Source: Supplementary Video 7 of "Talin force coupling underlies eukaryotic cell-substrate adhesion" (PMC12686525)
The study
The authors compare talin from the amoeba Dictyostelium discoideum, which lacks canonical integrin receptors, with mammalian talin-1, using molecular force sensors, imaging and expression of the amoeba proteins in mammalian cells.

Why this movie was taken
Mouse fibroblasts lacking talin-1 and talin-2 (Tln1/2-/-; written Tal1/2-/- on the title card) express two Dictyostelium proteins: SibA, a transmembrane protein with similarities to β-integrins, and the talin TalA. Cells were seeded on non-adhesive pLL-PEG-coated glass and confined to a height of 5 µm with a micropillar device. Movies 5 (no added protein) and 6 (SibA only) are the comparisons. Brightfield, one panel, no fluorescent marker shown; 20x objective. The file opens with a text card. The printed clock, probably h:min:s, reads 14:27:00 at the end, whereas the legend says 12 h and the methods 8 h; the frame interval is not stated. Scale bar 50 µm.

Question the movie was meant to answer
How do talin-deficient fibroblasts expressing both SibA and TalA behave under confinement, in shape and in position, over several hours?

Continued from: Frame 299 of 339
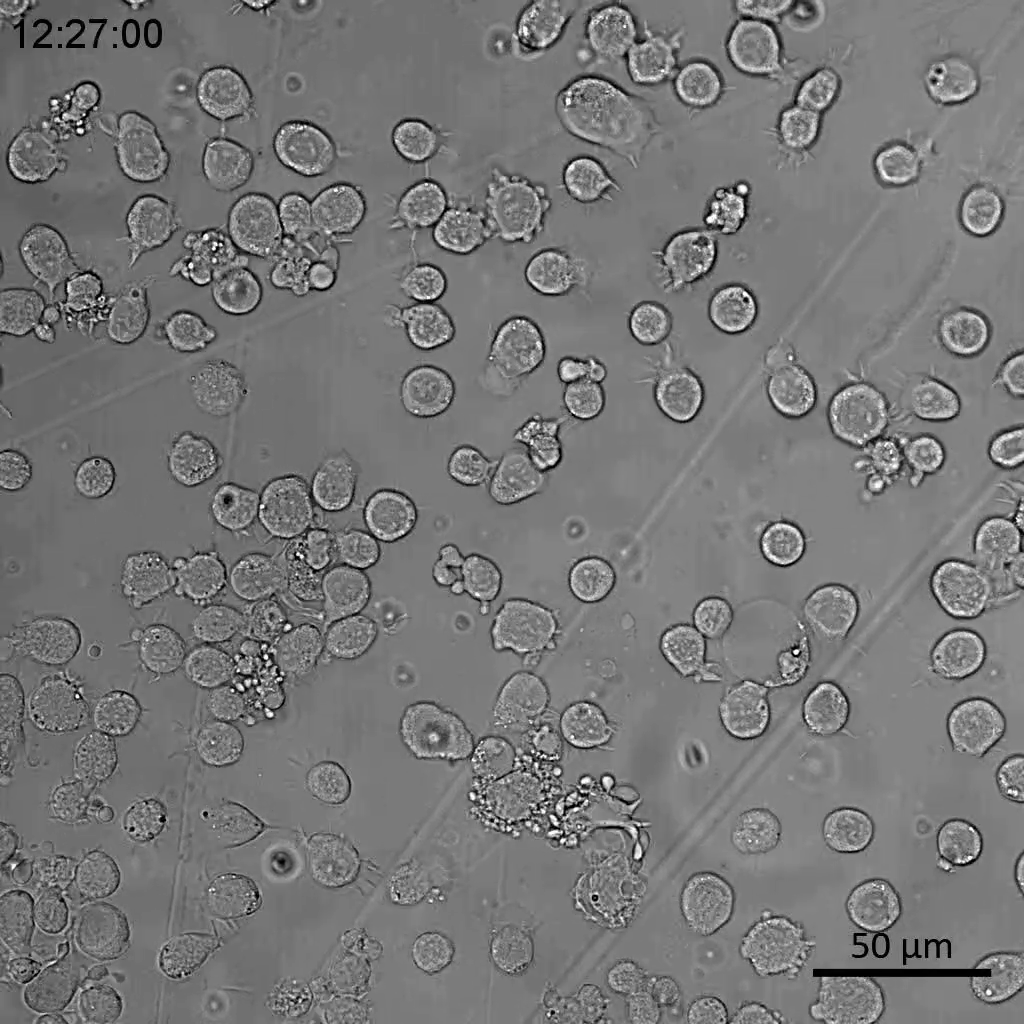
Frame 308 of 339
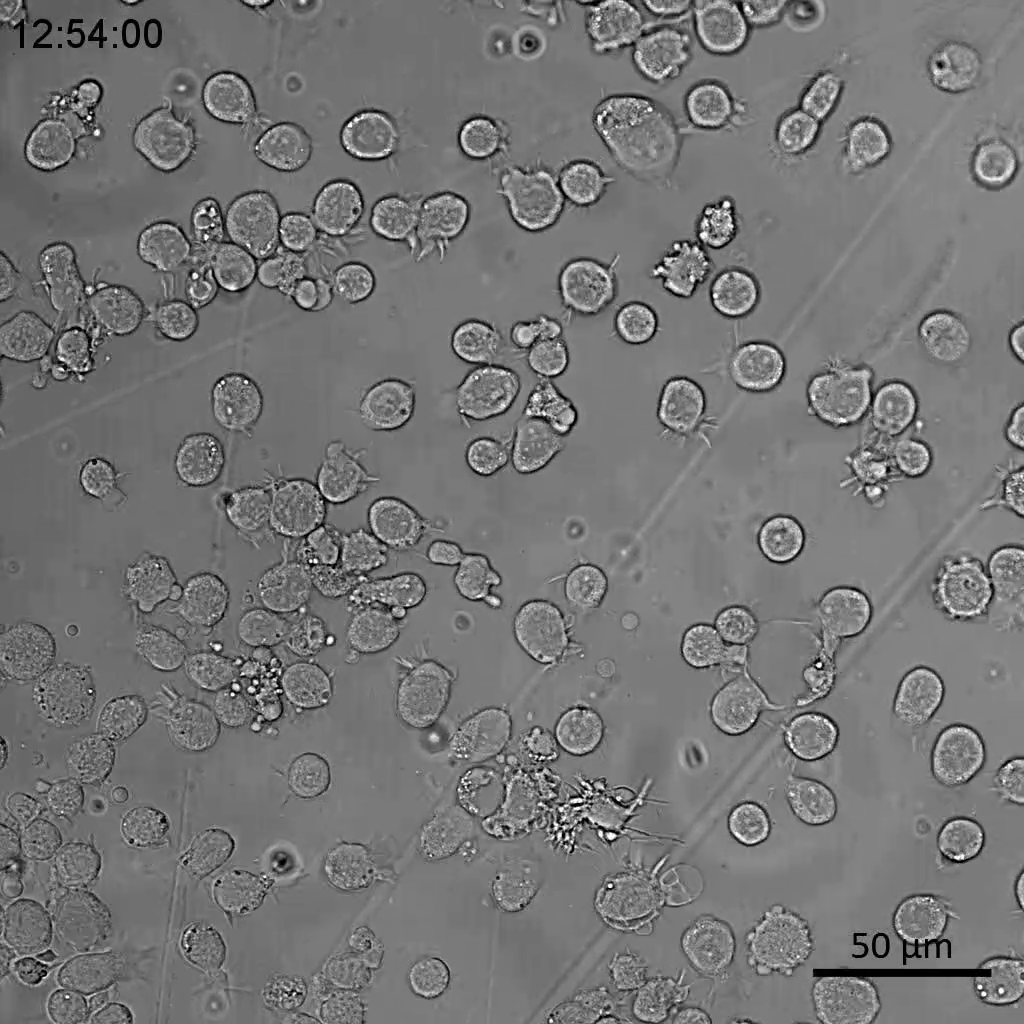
The survivors still break symmetry and move, while other cells keep failing. In the upper centre, two small stacked neighbours part: one travels about 20 µm in 27 min (roughly 44 µm/h) toward the upper-left cluster, and the other moves about 14 µm the opposite way, briefly tapering in its direction of travel. Such divergence rules out shared flow and suggests that each cell generates its own traction, through SibA–TalA or simply friction.

Near the upper right, a spiky cell still intact at 12:45 roughens by 12:51 and is a beaded body at 12:54, probably apoptotic. Below the centre, the bead coronas of the two dying cells contract into a ragged, spiky mass. The large balloon by the right-hand remains is still clear at 12:48, then its rim becomes hard to see by 12:54 as surrounding cells stretch thin strands around it. It may have collapsed or only been squeezed; brightfield cannot tell.

A faint-edged disc in the upper left regains a crisp margin by 12:45, again showing that paleness alone does not mean death. The large blebbing cell above the centre smooths by 12:39, then becomes lobed again, undivided.

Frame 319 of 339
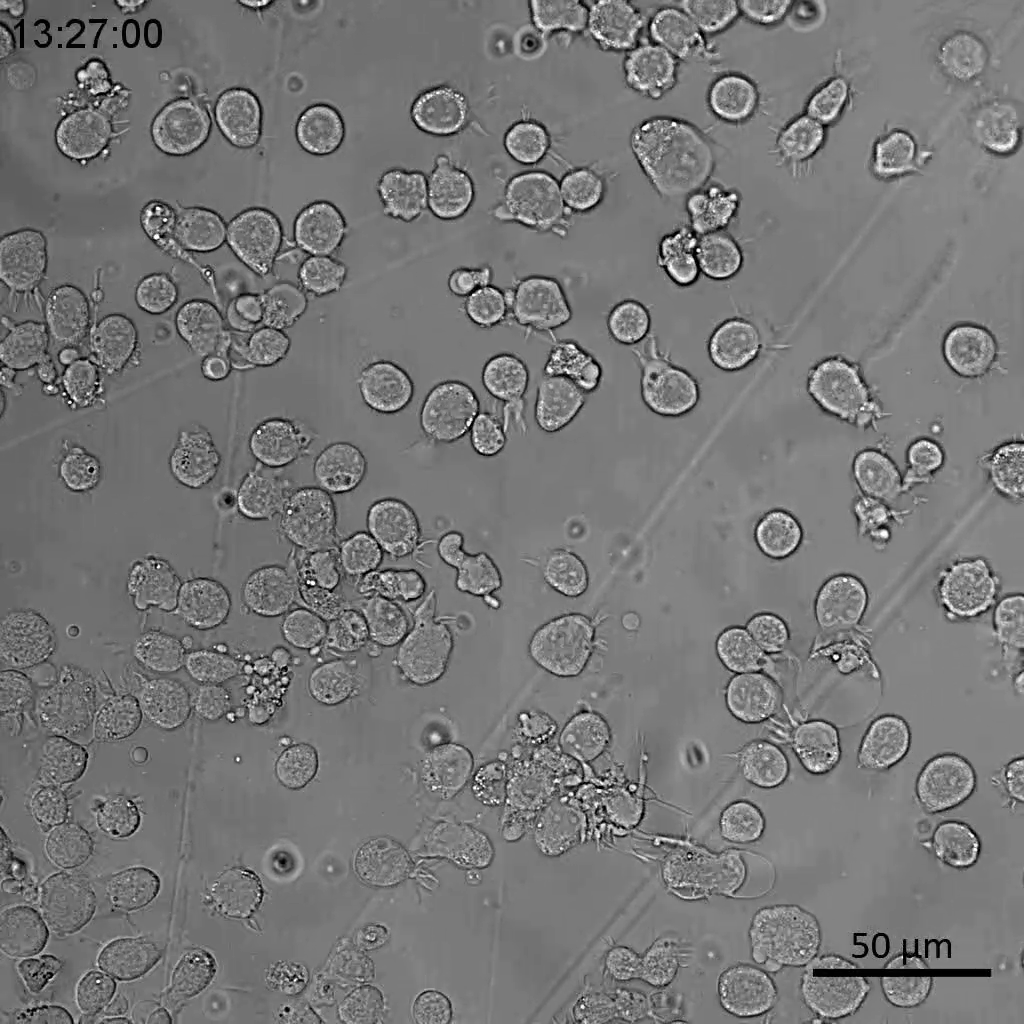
Protruding and travelling come apart again here. One cell right of the centre swings its branched process about half a turn, from bottom through left to top, yet shifts only about 5 µm, so actin polarity is re-aimed without lasting traction. By contrast, the tufted cell below the central cluster draws its processes into a pointed front and advances about 13 µm toward it, again fitting front traction.

Cells also pull on one another. Above the centre, a small cell carrying lobed remains travels about 23 µm; a larger neighbour joins it by a broad neck at 13:06, which stretches, then shortens as the neighbour follows about 14 µm. Cell–cell adhesion can thus transmit force, regardless of how either cell grips the substrate.

A cell with a clear balloon moves about 22 µm, balloon foremost, so ballooning need not mean death. The balloon by the right-hand remains shows a round, clear rim again by 13:27, so it either stayed sealed while neighbours crowded it or refilled.

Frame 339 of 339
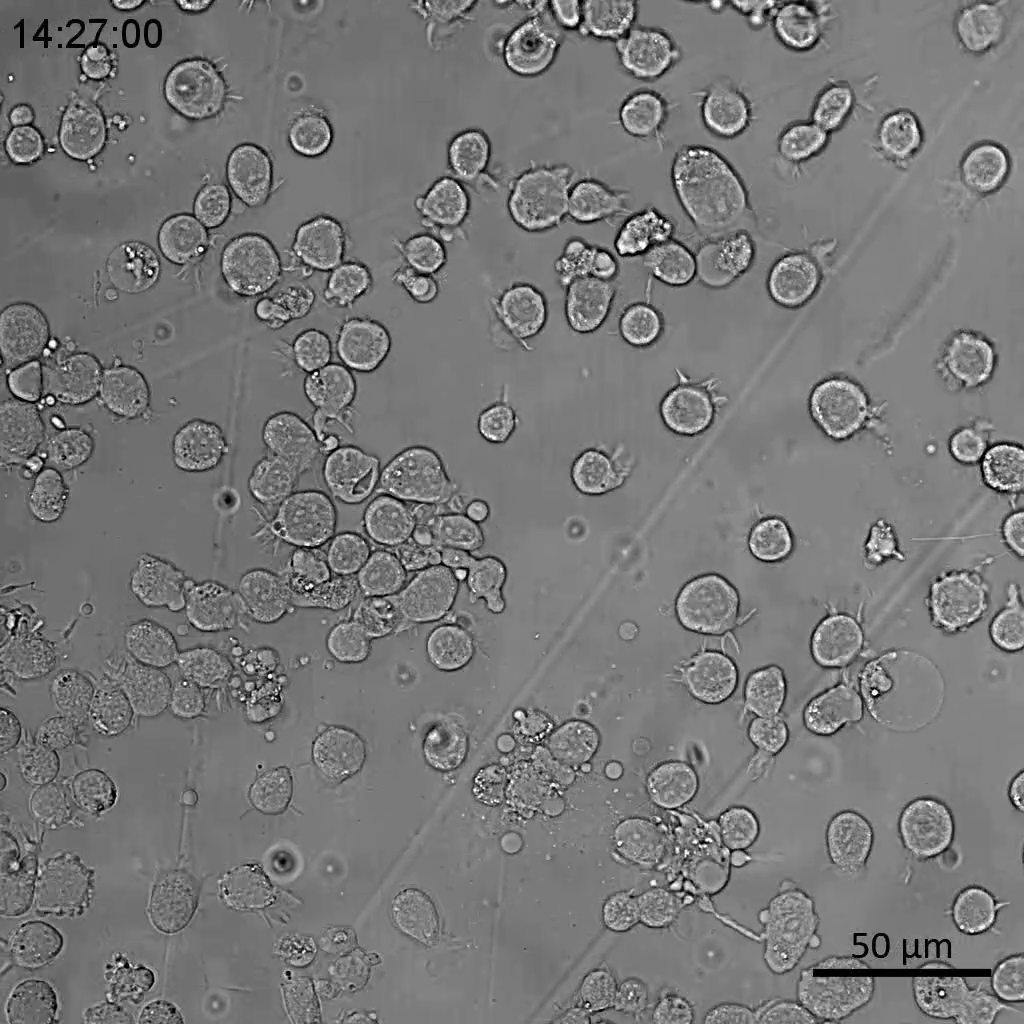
The cells end as they have behaved for hours: mostly rounded, with a subset polarised and travelling. The fastest, right of the central cluster, starts with its spikes facing its path and glides steadily about 43 µm in 60 min. A tufted cell above it moves about 37 µm, processes mostly ahead, trailing a thin thread to a former neighbour that is gone by 14:27, probably a tether that broke or retracted. Its larger neighbour moves about 23 µm the other way and joins the cluster, arguing against bulk flow.

Another cell turns its processes around its edge yet shifts only about 7 µm, so protrusion without stable polarity fails again. The necked pair above separates by 13:57, so that adhesion was breakable.

Two blebbing cells become spiky, showing that cortical pressure and actin protrusion can interconvert. Dying cells below the centre shed vesicles.

SibA–TalA coupling would fit these movements, but friction remains possible; attributing faster migration to the pair requires Movies 5 and 6.

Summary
Talin-deficient fibroblasts carrying SibA and TalA stayed mostly rounded for 14 h, yet a growing subset polarised and travelled. Talin normally links integrin tails to actin; TalA might link SibA in the same way, but brightfield shows neither protein. At 0:03 the cells were discs, many with fine processes. By 1:57 some moved at about 10 µm/h, and between 4:30 and 7:24 the fastest reached roughly 30–40 µm/h, commonly with the process-bearing end forward. Some moved with processes behind or with no long process, so front pulling is likely but not the only mode. Cells also stalled, rounded and reversed (8:15–9:27), while others re-aimed their processes with little travel. Blebbing, probably driven by cortical pressure, usually produced little movement; it often preceded division (several at 2:57–4:09, clearest at 11:00–11:09) and sometimes subsided. Many cells fragmented, including one of the fastest at 7:39 and a burst around 12:00–12:12. Travel continued until 14:27, when one cell had covered about 43 µm in the last hour.

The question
In shape, the cells remain rounded, oval or teardrop-like, with spikes, veils, stalks or blebs, and none spreads like an adherent fibroblast (frames 51, 103, 221, 339). In position, they differ widely: many barely move, while some travel tens of micrometres (clearest in frames 140–198, 239–257 and 319–339). Neighbours moving in opposite directions argue against bulk flow. Movies 5 and 6 support the card's claim. In sampled one-hour windows, tracked cells moved a median of about 6 µm here, against about 2 µm with no added protein or with SibA alone; about 18% of hourly moves exceeded 15 µm here, against under 2% in both controls. The control cells are also rounded and spiky, and some SibA-only cells have tails, so displacement separates the conditions better than outline. The limits are one movie per condition and unequal crowding (Movie 5 sparser, Movie 6 denser), and the movies do not show whether TalA must bind SibA; TalA alone is not among them. Nor can they separate specific grip from friction.

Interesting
First, migration built up slowly. Hourly moves above 15 µm were absent in the window near 1–2 h, about a quarter by 7–8 h and over a third by 13–14 h, with no such rise in the controls. Cells may remodel the coating, deposit matrix or adapt their cortex. I am fairly confident of the rise, not its cause; fresh cells on used coating, or a matrix stain, would test it. A puzzle is where TalA acts: in Dictyostelium talin A gathers at the rear (PMC6449030), while the fastest cells here often lead with a process. Tagged TalA in these cells would show whether it aids grip or rear contraction.

Second, large cells blebbed for long periods; some divided, others smoothed without dividing, and one pinched at 3:33 but was single again by 3:45. Confinement may delay mitosis or cause failed cytokinesis, producing polyploid cells. I am moderately confident of the behaviour, but unsure of its cause. Histone and membrane markers would test it.

Third, the fast stalked cell that collapsed at 7:39 later swelled a clear balloon, from about 15 µm at 9:45 to 24 µm at 11:42, indistinct around 12:54 but clear again from 13:27 to 14:27. Its membrane probably resealed and lost volume control rather than bursting. I am confident of the swelling and fairly confident that it is one balloon; an actin reporter plus propidium iodide would help.

